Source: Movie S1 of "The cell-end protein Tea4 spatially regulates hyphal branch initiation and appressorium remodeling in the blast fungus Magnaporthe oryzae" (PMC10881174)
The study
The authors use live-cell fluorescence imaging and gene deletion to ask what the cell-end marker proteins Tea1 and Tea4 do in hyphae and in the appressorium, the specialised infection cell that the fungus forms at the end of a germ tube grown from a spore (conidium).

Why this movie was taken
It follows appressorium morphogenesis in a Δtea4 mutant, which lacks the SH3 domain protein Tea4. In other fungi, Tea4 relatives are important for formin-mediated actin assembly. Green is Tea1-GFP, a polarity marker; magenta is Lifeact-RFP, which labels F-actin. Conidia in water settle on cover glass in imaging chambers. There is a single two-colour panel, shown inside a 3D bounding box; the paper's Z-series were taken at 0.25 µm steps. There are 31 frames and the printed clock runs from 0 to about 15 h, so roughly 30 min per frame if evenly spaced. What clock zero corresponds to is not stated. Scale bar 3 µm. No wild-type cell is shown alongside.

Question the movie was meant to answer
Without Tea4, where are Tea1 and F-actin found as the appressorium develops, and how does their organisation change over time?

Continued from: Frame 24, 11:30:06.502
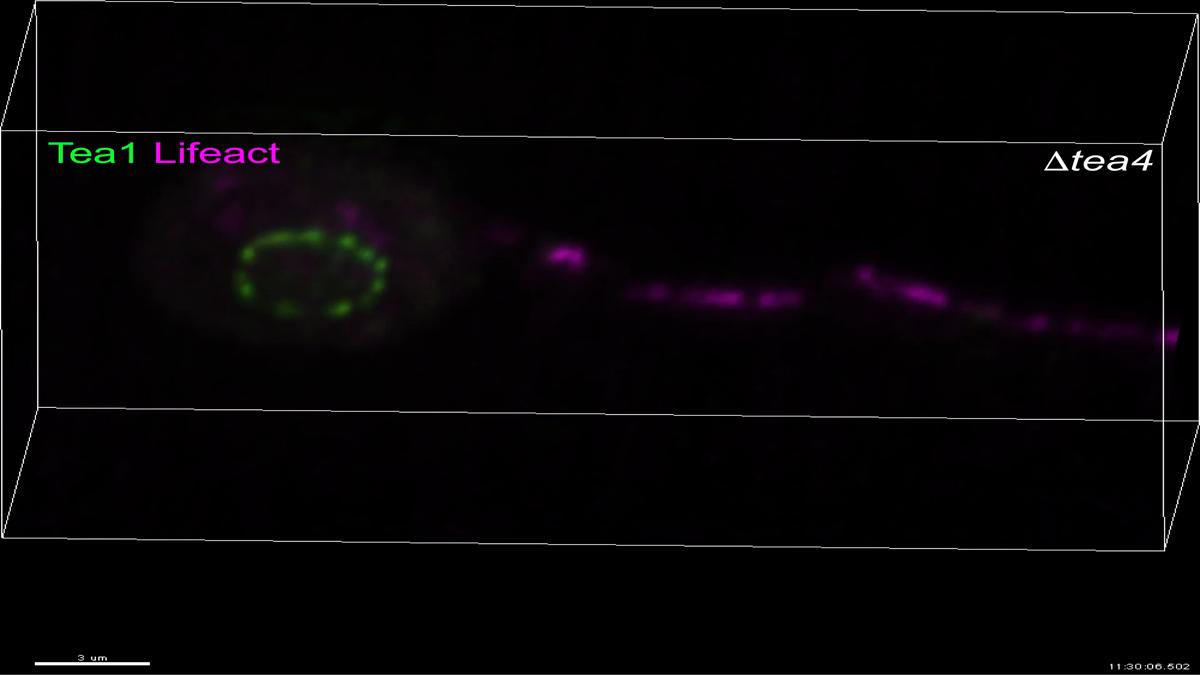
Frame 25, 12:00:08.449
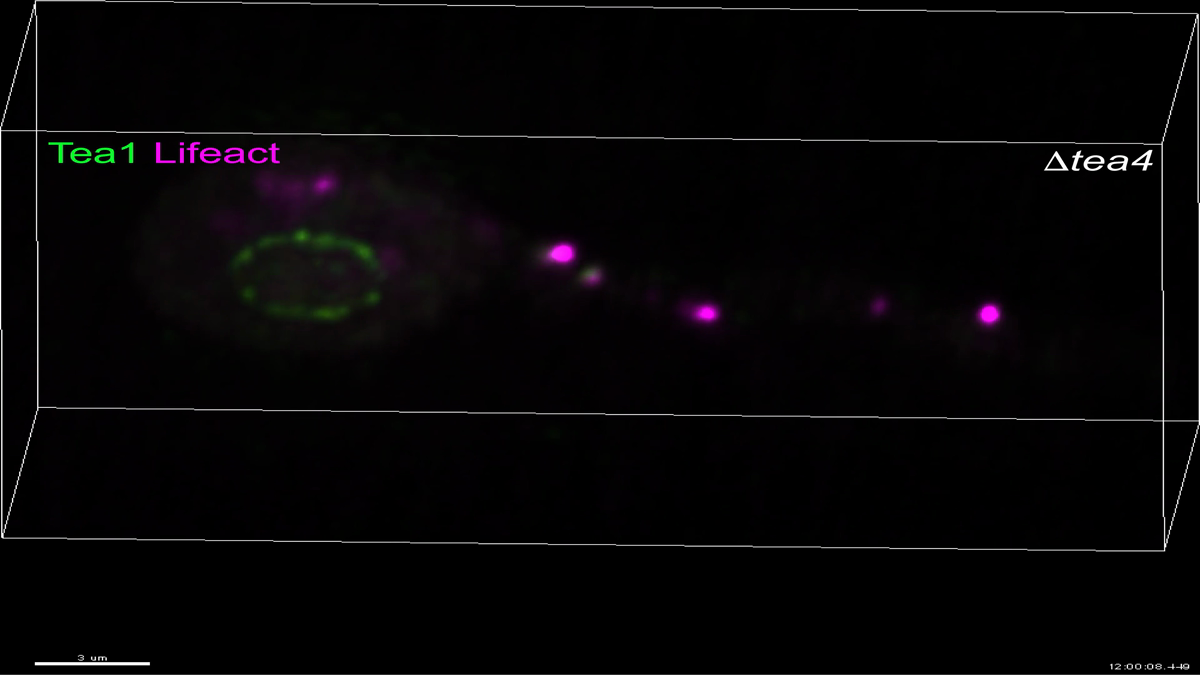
The germ tube's F-actin has collapsed, supporting degeneration over stable cables. Within 30 min the streaks, including the 4.5 µm run, are gone, leaving three intense compact Lifeact-RFP foci, each about 0.5 to 0.7 µm across, and dimmer ones, with little signal between them. Filaments may have condensed into actin aggregates or bodies, as in stressed or energy-depleted fungi. Alternatively, RFP, which resists proteolysis, may have collected in vacuoles during autophagy, so these foci need not be F-actin. The two foci nearest the neck, one intense and one small, carry both Tea1-GFP and Lifeact-RFP signal, which could be shared aggregation or autofluorescence from dying cytoplasm rather than a polarity site.

The appressorium behaves differently, keeping its Tea1 ring at about 3.9 µm, so narrowing has paused. Tea1 is dimmer, spread along two smoother arcs with gaps at the ends. The strongest Lifeact-RFP patches now lie toward the cell's periphery, and only a dim one still abuts the ring's neck-facing end; contact with the ring stays local and shifts from frame to frame.

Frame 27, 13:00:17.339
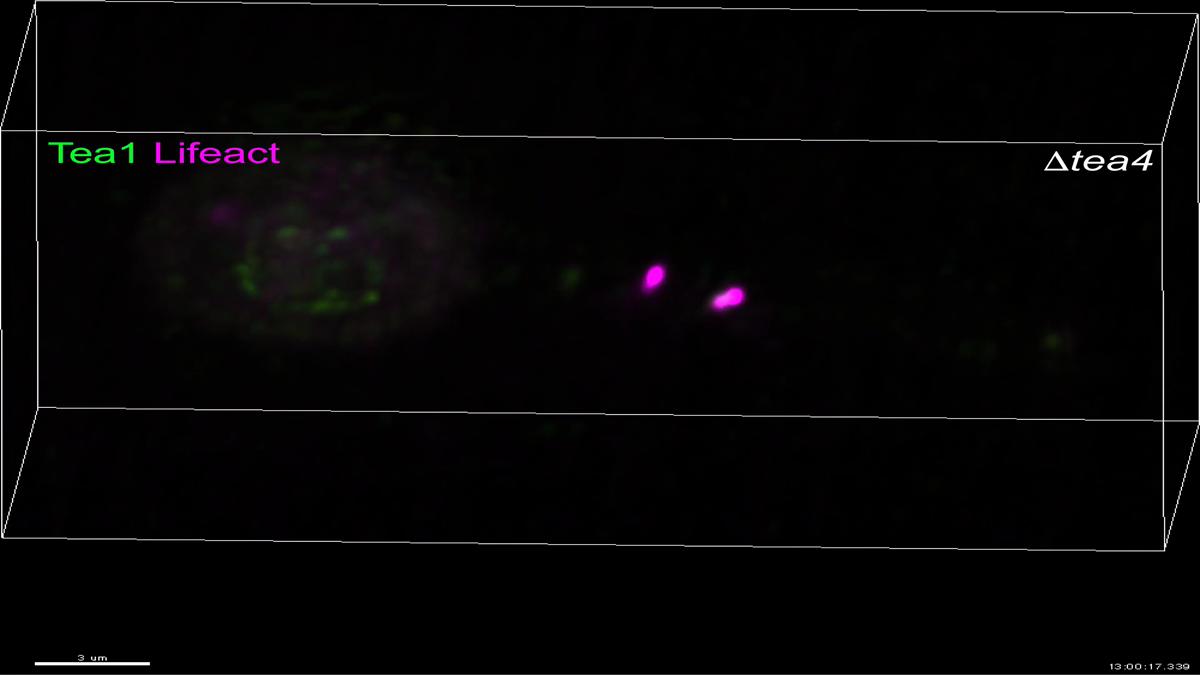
The appressorium is losing Tea1 order at its probable pore domain, and F-actin briefly gathers inside it. By 12:30 the two smooth Tea1-GFP arcs have broken into clumps, some inside the former outline, and a patchy Lifeact-RFP haze fills part of the domain's interior, about 1.7 times brighter than the surrounding body. Actin can thus reach this region without Tea4, as a haze rather than a ring, although actin deeper in the cell could overlap it in this view. By 13:00 the haze has loosened into faint strands across the body, with one small patch well away from the ring. Only dim Tea1 fragments remain, still tracing an ellipse about 3.7 to 3.9 µm long, so narrowing has essentially stopped and Tea1 is probably dispersing from a scaffold that stays in place. Since the ring recovered from similar fading at 10:00, this may be another unloading cycle rather than final loss.

In the germ tube, the farther foci have disappeared by 13:00, leaving two bright bodies in different positions, one elongated as if two had met. No streaks reform, and the tube's own faint haze almost vanishes. This suggests aggregates or vacuolar RFP in a degenerating tube more than working actin. The small focus that carried both signals at 12:00 brightens in place by 12:30, but moves or vanishes by 13:00, which argues against a fixed polarity site.

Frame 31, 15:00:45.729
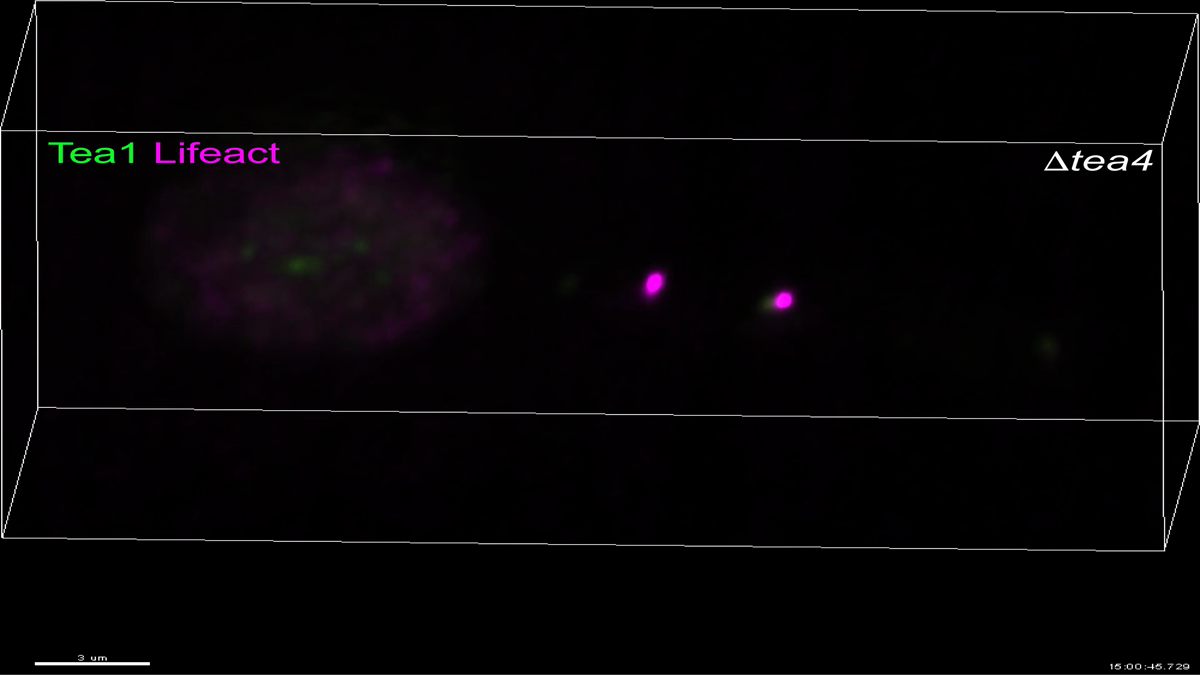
The appressorium ends the movie with its Tea1 ring dismantled and F-actin redistributed toward the cortex. By 13:30 the fragments no longer trace the ellipse, and by 15:00 Tea1-GFP is down to a few spots, the brightest near the middle of the former ring. The domain may have collapsed inward, or Tea1 may simply be dispersing. The ring has not reformed in two hours, so this looks less like the earlier unloading cycle, though bleaching may contribute and later recovery cannot be excluded.

Lifeact-RFP first reappears centrally, as one spot shared with Tea1 at 13:30 and a loose haze over and beside the former ring at 14:00. It then assembles into many patches at 14:30, strongest on the neck-facing side, and spreads more evenly by 15:00. The appressorium therefore still makes F-actin, and some passes over the former Tea1 site without forming a ring. Thus Δ*tea4* builds a long-lived Tea1 ring without a matching actin ring. Proving that Tea4 couples them needs wild type, where pore actin has been imaged at 24 h (PMC11808454), perhaps later than this movie reaches.

In the germ tube, one body stays put. The other, flanked by Tea1-GFP signal, drifts about 1.4 µm away from the appressorium, mostly between 13:30 and 14:30, consistent with a loose aggregate or vacuole.

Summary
In the blast fungus, a germ tube tip must stop growing, swell into an appressorium and set up a basal pore for host entry. In this Δ*tea4* cell, Tea1 caps the growing apex until about 2:00, then contracts to a patch as the tip swells by 3:00 and scatters by 3:30. F-actin assembles at the neck at 3:30 to 4:00, probably as a cytokinetic ring, and is largely gone by 4:30. As expansion ends, Tea1 puncta gather into a ring within the body, probably at the base, continuous by 5:00. Its long axis falls from nearly 6 to about 3.9 µm by 11:30, with a pause between 6:00 and 8:30. Tea1 fades at 10:00, reloads by 11:30 and loses its ring order from 12:30. F-actin in the body stays in short-lived patches, forms a brief haze inside the failing ring at 12:30, and ends scattered through the cell, strongest near the cortex. Germ-tube F-actin forms streaks at 11:30, which collapse into compact foci by 12:00, probably during degeneration.

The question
The movie answers this partly. Without Tea4, Tea1 still marks the growing tip (2:00) and forms a ring in the appressorium that lasts about seven hours with interruptions (5:00 to 12:00; clear at 6:00 and 11:30), then is dismantled by 15:00. F-actin concentrates at the neck (3:30 to 4:00), but in the body it only touches or flanks the Tea1 ring locally (5:30, 7:00, 8:00, 9:00, 11:30) or lies diffusely inside it (12:30), and never forms a matching ring. This fits failed coupling of Tea1 to actin assembly. However, wild-type pore actin has been imaged at 24 h (PMC11808454), so the movie may end too early. One cell, no wild type and unlabelled septins mean that cause, timing and pore identity remain unproven.

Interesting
1. The Tea1 ring narrows by about a third and reloads at nearly the same place after fading. A persistent cortical scaffold, perhaps septins, may contract while Tea1 exchanges on it. I am confident of the narrowing, but the scaffold is a guess. Imaging Tea1 with a septin, FRAP and septin inhibition would test it.

2. The neck F-actin assembly lasts at least 30 min without visible closure, whereas in *Neurospora* ring assembly and ingrowth together take about 12 min (PMC4011870). Tea1 does not gather there, although the paper's hyphal movie S2 shows Tea1 rings joining septa within minutes of Sep5 and staying. Closure may be delayed in Δ*tea4*, actin may linger at the septal pore, or this septum may differ from hyphal ones. Confidence is low at 30 min sampling. Minute-scale imaging with a myosin II marker and wall dye, in mutant and wild type, would decide.

3. Germ-tube streaks become compact foci within 30 min while the appressorium keeps its Tea1 ring. In wild type the germ tube collapses through infection-associated autophagy (PMC5542705), and the septum may isolate it. Confidence is moderate for degeneration but low for whether the foci are F-actin. Viability and vacuole dyes, an autophagy mutant and an independent actin probe would test this.

